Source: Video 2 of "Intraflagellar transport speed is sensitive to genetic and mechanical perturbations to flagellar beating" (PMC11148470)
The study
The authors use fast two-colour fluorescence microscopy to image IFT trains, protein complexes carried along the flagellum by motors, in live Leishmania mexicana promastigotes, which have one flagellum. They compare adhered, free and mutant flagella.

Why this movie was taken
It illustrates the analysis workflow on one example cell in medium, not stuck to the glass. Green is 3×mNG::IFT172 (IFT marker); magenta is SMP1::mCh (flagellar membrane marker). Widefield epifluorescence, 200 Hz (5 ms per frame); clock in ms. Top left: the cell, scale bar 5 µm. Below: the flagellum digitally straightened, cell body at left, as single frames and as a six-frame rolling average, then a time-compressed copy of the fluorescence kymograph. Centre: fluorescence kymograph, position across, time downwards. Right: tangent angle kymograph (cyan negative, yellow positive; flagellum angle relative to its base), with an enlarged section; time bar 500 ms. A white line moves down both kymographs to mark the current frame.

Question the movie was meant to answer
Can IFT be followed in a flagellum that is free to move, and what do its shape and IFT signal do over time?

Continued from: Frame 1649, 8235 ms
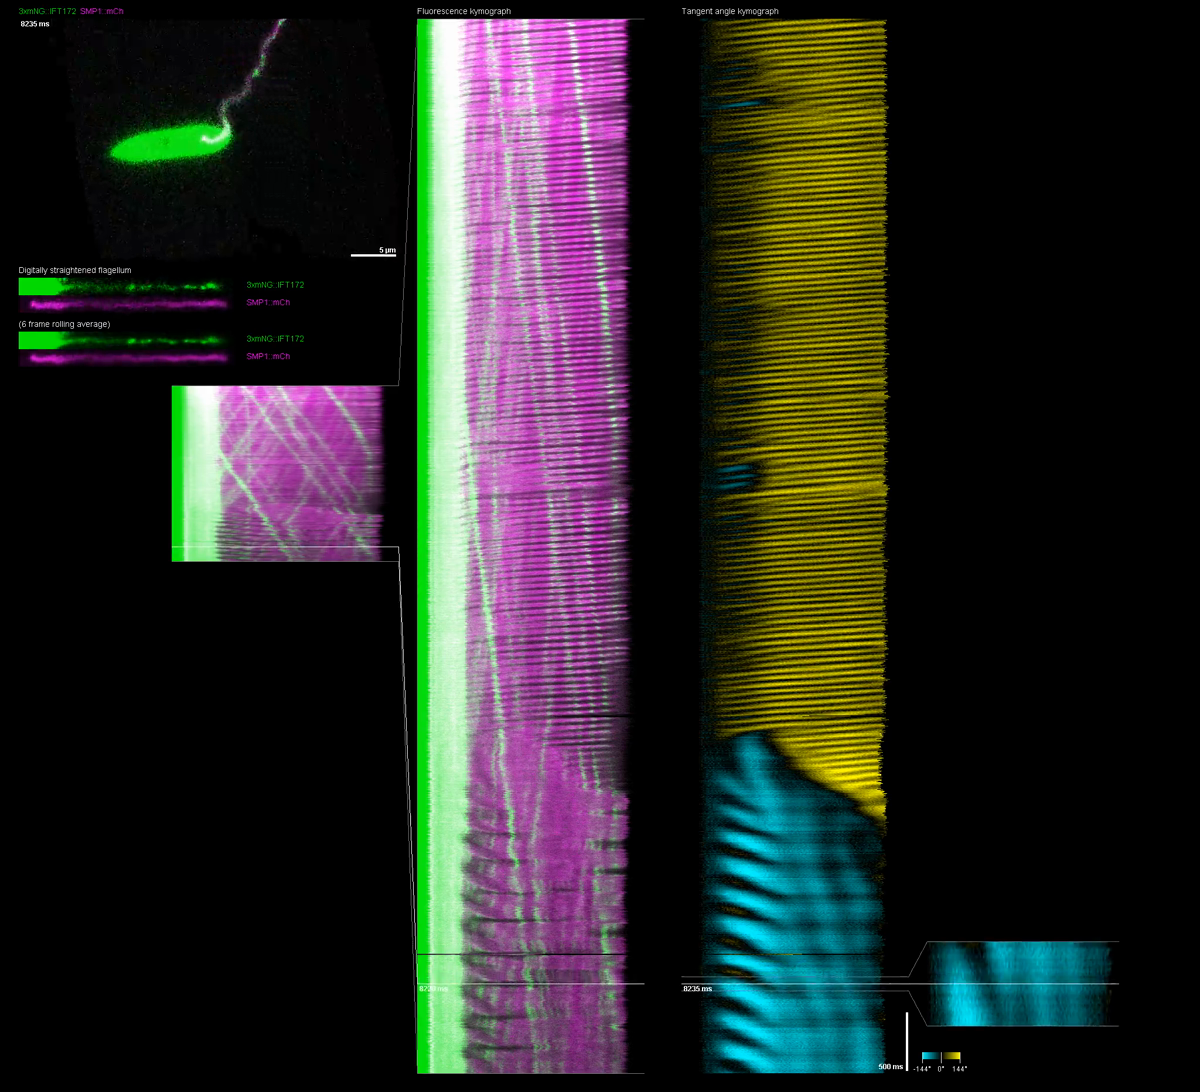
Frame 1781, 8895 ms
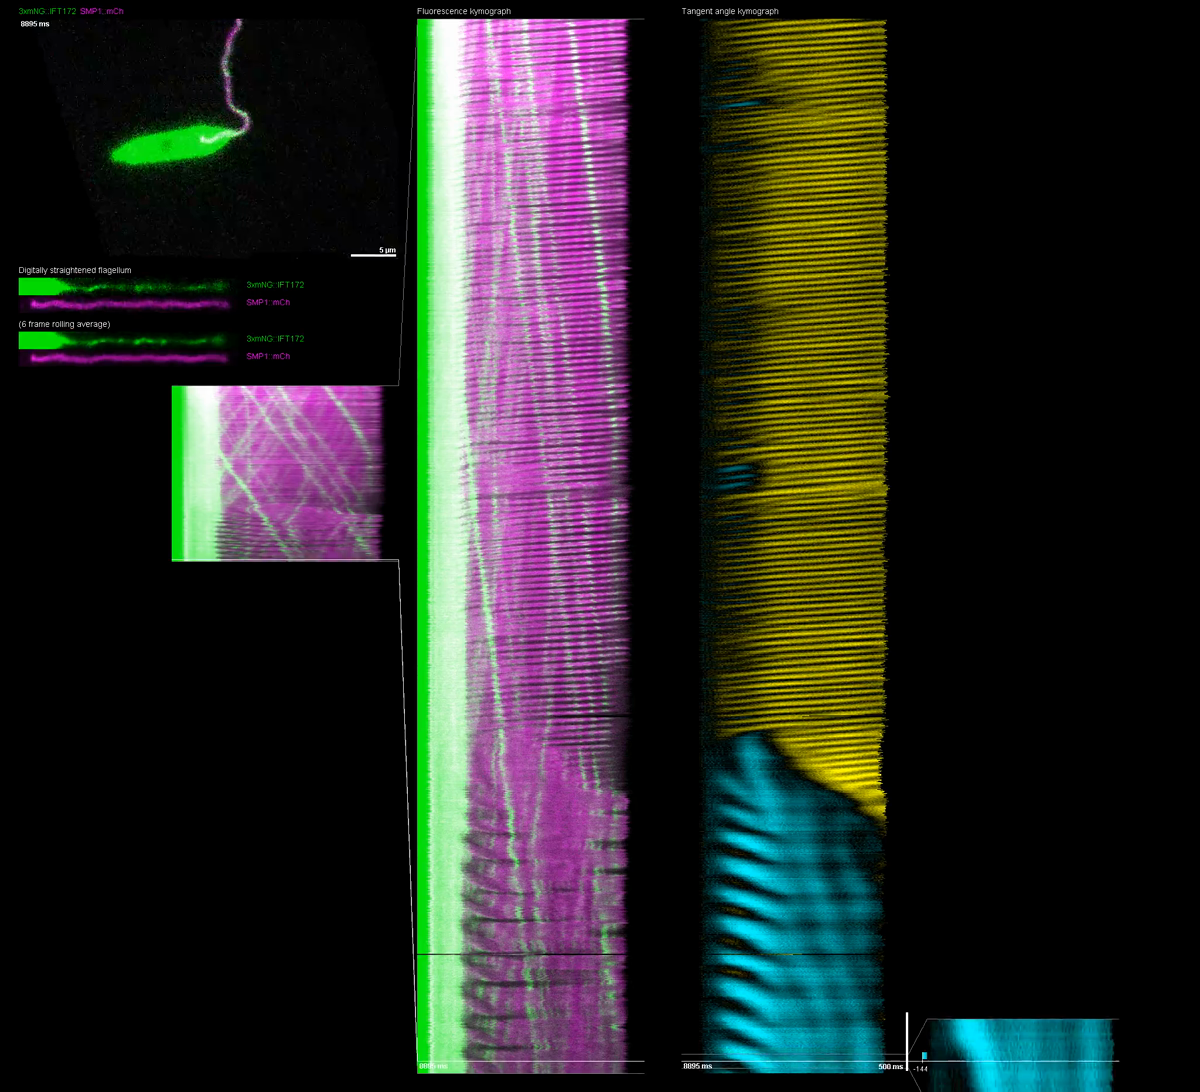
The axoneme makes about two and a half more base-to-tip strokes at nearly four per second, so the reorienting mode holds with no return to the forward beat. Similar shapes, with a tight proximal bend and an almost perpendicular distal shaft, occur at 8355 and 8895 ms, about two cycles of 270 ms apart. Strong negative bends keep forming near the base and weakening outward, while the phases between them become less close to zero toward the end, so the one-sided bias deepens slightly. The cell body still keeps its angle to the image borders within about 5°, so this beat does not visibly turn it.

The tracked IFT172 train gains about 0.8 µm. Since it came clear of the basal pool it has covered almost 8 µm at an average of 1.4 µm/s, varying between about 1.2 and 1.8, through the forward beat, the switch and the slow strokes. Trains in adhered flagella of this study run at a similar pace, so this free flagellum's IFT shows no clear dependence on beating.

This train is still about 10 µm from the tip. A more distal train does complete its run, slowing to a halt at about 8.6 s roughly 1 µm from the membrane's end, where the first leading train also stopped. Probably both reached the tip region; neither turnaround is seen, nor is the switch's trigger.

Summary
This *Leishmania* flagellum runs two motor systems side by side. Axonemal dyneins, inferred since they are unlabelled, bend the shaft, while IFT motors carry IFT172-marked trains along it. From 0 to about 6.1 s, bends run tip to base at 17–18 per second, the forward-swimming mode. Reverse excursions near the base, at about 0.73 and 3.8–4.0 s, stall or block waves and cost about a beat before the rhythm resumes. At about 6.1 s a reverse bend forms near the base and persists; it spreads tipward, accelerating from about 10 to 25 µm/s, and overtakes the distal waves by about 6.6 s. Base-to-tip waves start at the base from about 6.4 s, and by 7.1 s the axoneme has a slow, asymmetric beat at about four per second, which lasts to the end. Meanwhile IFT172 trains move both ways at roughly 1–2 µm/s. A leading train slows from 1.6 to 1.1 µm/s and halts about 1 µm from the membrane's end at 3.5 s; another emerges from the basal pool at about 3.3 s and advances almost 8 µm, averaging 1.4 µm/s, through both modes. The cell body hardly changes its angle to the image borders, so no turning is shown, and the switch's trigger is not reported.

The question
Yes for tracking, only partly for the complete transport cycle. IFT can be followed in this free flagellum: the straightened kymographs hold continuous outbound tracks through the fast beat (0–5400 ms), the switch (6180–6735 ms) and the slow strokes (7140–8895 ms), with inbound tracks too, one crossing the switch itself. Shape changes from tip-to-base waves through a spreading proximal bend to base-to-tip strokes, as the angle kymograph shows. IFT172 brightness flickers with bending, and distal SMP1 dims with it, so focus and tracing explain much of that change; the displayed panel clips the tip, but the straightened data keep it. Two outbound trains halt near the tip, at about 3.5 and 8.6 s, probably on arrival. In adhered flagella of the same study trains wait there about 4–6 s, so this 9 s recording is short for seeing turnaround. The basal glow hides train launch. One cell cannot establish typical rates.

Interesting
First, the basal excursions resemble the start of the real switch: in each, tip-to-base waves stop partway down, the first stage described for this switch [PMC7595685], so they may be aborted switches. Confidence is low to moderate: there are only two, and cell roll could mimic them. Three-dimensional tracking of many cells with a cAMP reporter would test this, since cAMP, rather than calcium, is the messenger shown to induce base-to-tip beating in demembranated *Leishmania* [PMC5110981].

Second, for about 0.2 s new waves start at the base while old ones still start near the tip. The two regions may be regulated separately, perhaps through their different dynein docking proteins [PMC11971395]. The sequence is clear here, the mechanism uncertain. Docking mutants and local cAMP uncaging would test it.

Third, the emerging train's average speed shows no clear dependence on beat rate or wave direction and is close to the 1.5–1.6 µm/s of trains in an adhered flagellum, suggesting that bending and fluid drag load IFT motors little. Confidence is moderate, resting mainly on one train whose local pace varies. Comparing many trains before and after switches, and in paralysed flagella with normal IFT, would test this; higher-viscosity medium would add load.

